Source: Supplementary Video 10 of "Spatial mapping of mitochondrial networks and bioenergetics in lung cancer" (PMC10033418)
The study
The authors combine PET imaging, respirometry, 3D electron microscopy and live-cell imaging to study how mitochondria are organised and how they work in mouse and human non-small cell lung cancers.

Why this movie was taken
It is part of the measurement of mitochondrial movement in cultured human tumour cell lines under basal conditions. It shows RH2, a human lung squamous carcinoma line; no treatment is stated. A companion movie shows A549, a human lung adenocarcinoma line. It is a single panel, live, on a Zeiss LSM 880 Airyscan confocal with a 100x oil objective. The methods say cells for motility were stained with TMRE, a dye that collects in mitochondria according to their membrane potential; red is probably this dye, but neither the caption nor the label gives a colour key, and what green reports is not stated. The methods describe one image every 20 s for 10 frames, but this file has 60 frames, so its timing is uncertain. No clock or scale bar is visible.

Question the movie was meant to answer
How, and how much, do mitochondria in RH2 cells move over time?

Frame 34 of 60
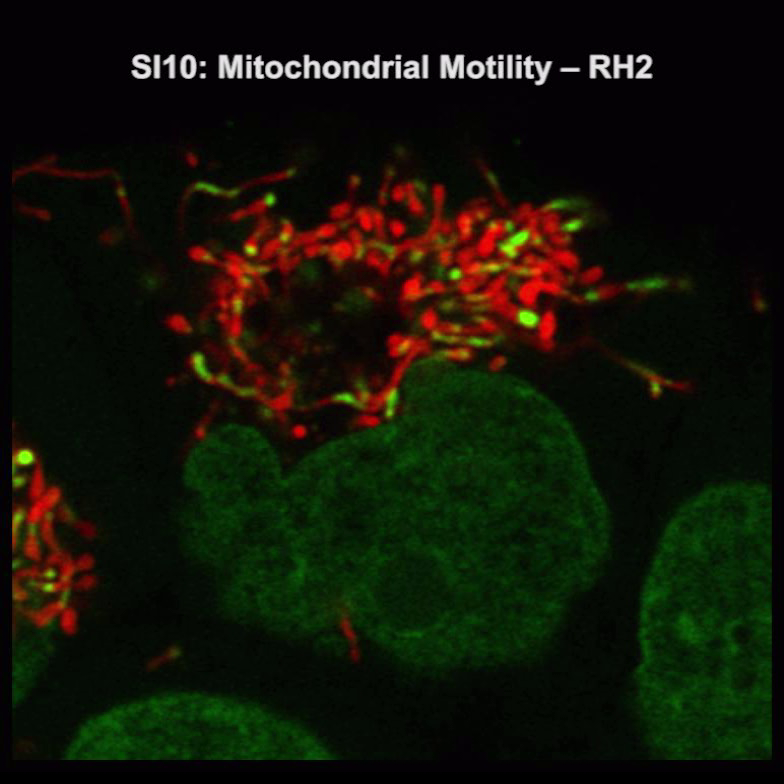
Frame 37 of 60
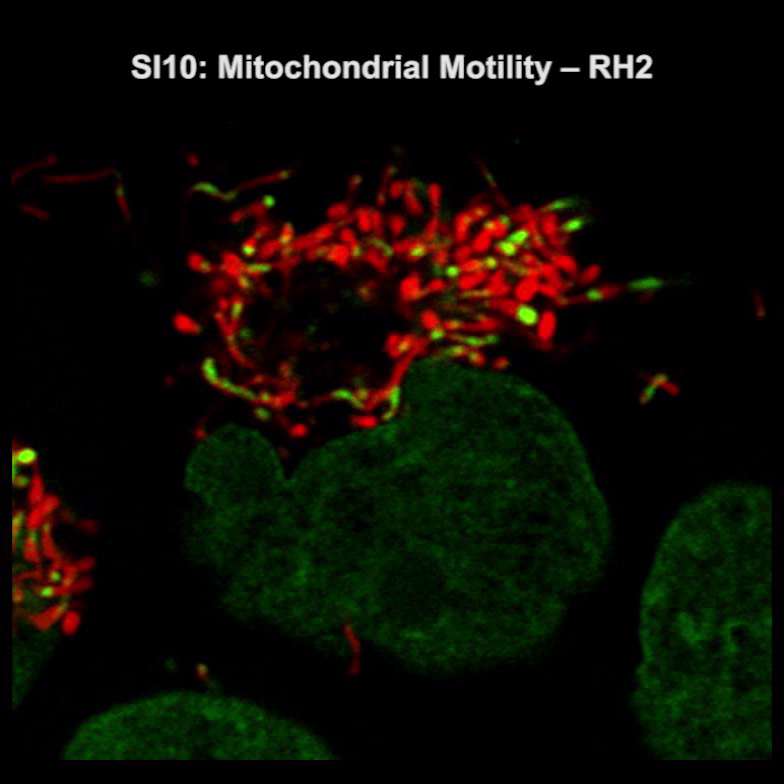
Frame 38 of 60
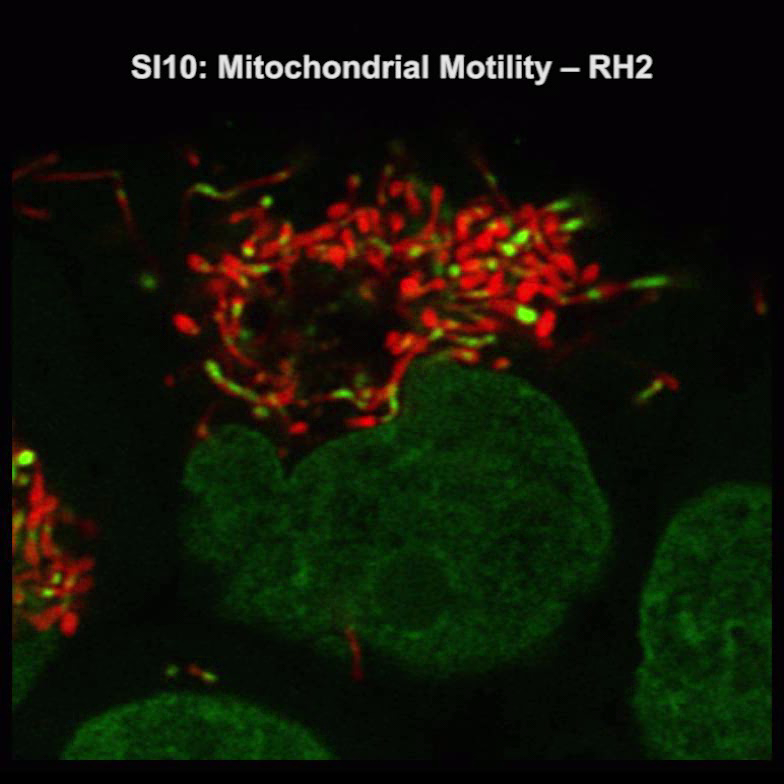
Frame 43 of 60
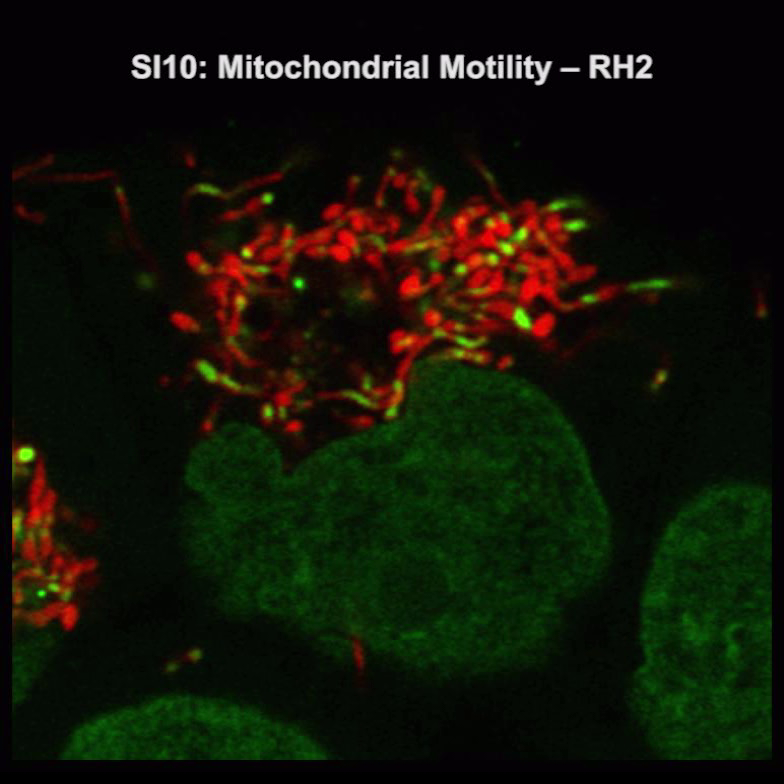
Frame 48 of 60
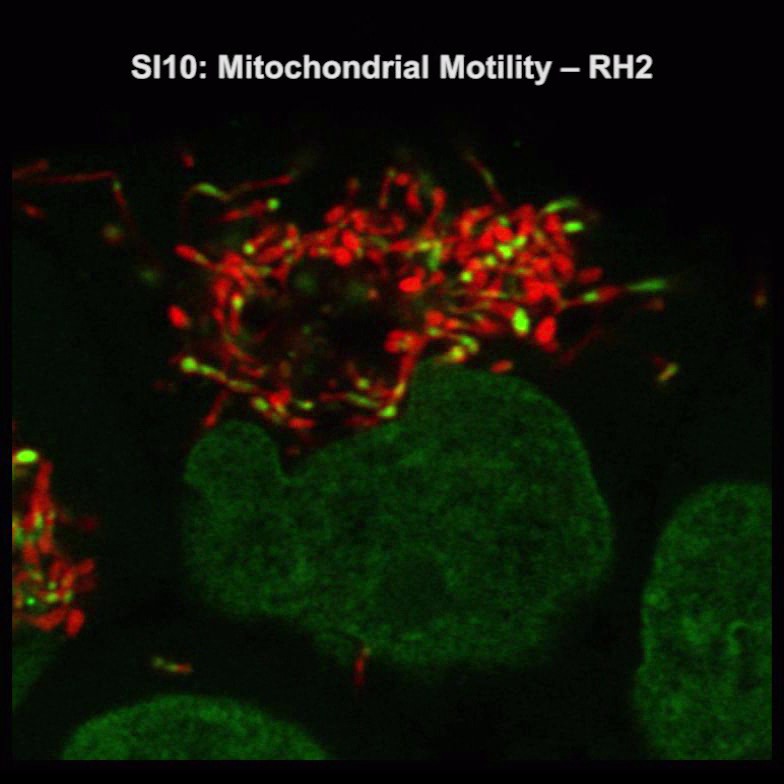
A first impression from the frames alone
A large ovoid body rich in the second signal appears to lengthen, split and give way to a string of beads, while its twin stays intact. Seen: for about the first 29 frames this body is one compact ellipse. At about 31-34 it looks longer and double, at 36-41 it is in pieces, and by 44-51 a row of small two-signal beads lies along the same part of the cluster. The similar ovoid nearer the nucleus stays compact throughout, which argues against a field-wide focus shift. Inference: this could be division or unfolding of a swollen mitochondrion, redistribution of its contents, or loss of one body from the plane while a beaded tubule enters it. The notes did not follow it, and it may be a better fission candidate than those they examined.

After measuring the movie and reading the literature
Bright body fades beside beads already there
One bright green spot inside a crowded group of mitochondria seems to break into a string of beads, but at least two of the four beads were already there, a third had shown up beside it much earlier, and the spot itself mainly fades away.

First, what cannot be tested: the movie is one plane, its green label is unnamed and its red channel is corrupted by compression in green-rich bodies. Neither membrane division nor movement out of the section can be demonstrated. This is one event in one cell.

The reader saw the upper of two green-rich ovoids in an RH2 cell lengthen, split and become a string of beads from frame 29, and suggested division or unfolding of a swollen mitochondrion. The end points are right: a compact ovoid early, a row of four green spots by frames 44-51, and a twin that stays compact.

The path between them is not as described. A second spot at the ovoid's corner has its own peak in frames 13-20 and is clearly necked in four of them, merges visually in 21-28 and reappears. Two of the four beads have separate earlier histories. The lowest is followed without a gap from frame 3; the next is a neighbouring body, bright from frame 3, that shrinks to a bead by about 35, though its track is weaker around 24-26. That meets the reader's own refutation test for the string.

Nor is signal seen passing to the beads. The ovoid's half of the local box loses 70% of its green, while the neighbour's half does not rise and the two do not vary inversely. A two-spot fit does give the neighbour a modest gain, but it is loose and the pixels are clipped. The fading is not proof of local departure: in 17 same-size boxes across the cluster the median loss is 27%, and 5 lose at least as much as the ovoid's neighbourhood. This corrects my first control, which was diluted by nuclear background. The ovoid's own loss is still larger than its twin's (ratio 0.96) and than 7 of 8 other bright spots. Whole bodies also drop out elsewhere: 1 of 8 in RH2 after frame 30 and 3 of 8 in early A549.

I reject the bead-string interpretation. Alignment of separate bodies, with fading of one, is the best account, about 75%. Touching and parting of the ovoid and its neighbour is seen; its mechanism is untested. Fission of that pair remains possible, about 10%.

Nuclei plus foci within mitochondria suggest a DNA dye (inference). Attachment and detachment of nucleoids without fission is published for HeLa (PMC5595809), and persistent nucleoid-rich mito-bulbs for A549 (PMC7993880). The source paper's motility and static-morphology figures give population statistics and do not describe this event. Little is left as new.

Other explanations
1. U and C are two dye-rich clusters or lobes of one mitochondrion that touch and part, without membrane division: explains two spots at 13-20, merged 21-28, two again at 29+; cannot be told from two neighbouring mitochondria. About 40% for the U-C pair, compatible with the line-up explanation.
2. Fission of U into U and C at 30-38: for, neck deepens and fitted C gains; against, a similar separation was seen and reversed earlier, the model-free C half does not gain, boundary unreadable. About 10%.
3. Swollen body unfolding or pearling into a four-bead string: against, R and E pre-date it. About 3%.
4. General fading/bleaching of green in mitochondria: for, median box change -27%; against as sole cause, twin 0.96 and U -70%. Contributes, but alone about 5%. Global defocus or drift: nucleus steady, about 3%.
5. Display or encoding artefact: affects 1-2 and 37 only; about 2%.

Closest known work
Nearest: PMC5595809 (passages read): SYBR Green I nucleoids in HeLa attach, move together and detach independently of mitochondrial fission and fusion, 50-66% of nucleoids within 2 min. Same: touching and parting of green foci; differs: cell line, known dye, normal-size nucleoids, short interval. Nothing beyond a possible instance in RH2 is left as new.
PMC7993880 (passages read): A549 mito-bulbs with clustered nucleoids, persistent over 4 h, no fission seen. Same: large bodies, line of the companion movie, persistent twin; differs: not RH2.
PMC6143240 (passages read): SYBR Gold gives bright mitochondrial foci over weaker nuclei in HeLa. Same pattern; differs: line.
PMC13627768 (passages read): review of pearling, reversible beading of one tubule that spaces nucleoids. Differs: the beads here are not shown to share a tubule.
PMC7478960, PMC8610998 (abstracts only): nucleoid transport by tubulation; fission and nucleoid distribution.

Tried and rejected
"Rest of cluster -6%" as a control for local loss: rejected, it included nuclear background; the same-size box control shows -33% is ordinary. Profile peak counts along the U-C axis: too sensitive to neighbours. Fixed-threshold area of U: jumps between merged and split states. Red outlines: compression checkering. Backward linking of C: fails before 13 and in 21-28 because it is unresolved from U. Automatic following of U: slid onto C. Fitted C gain: kept but not relied on, since the model-free half-box does not show it. Further literature searches found no closer case.

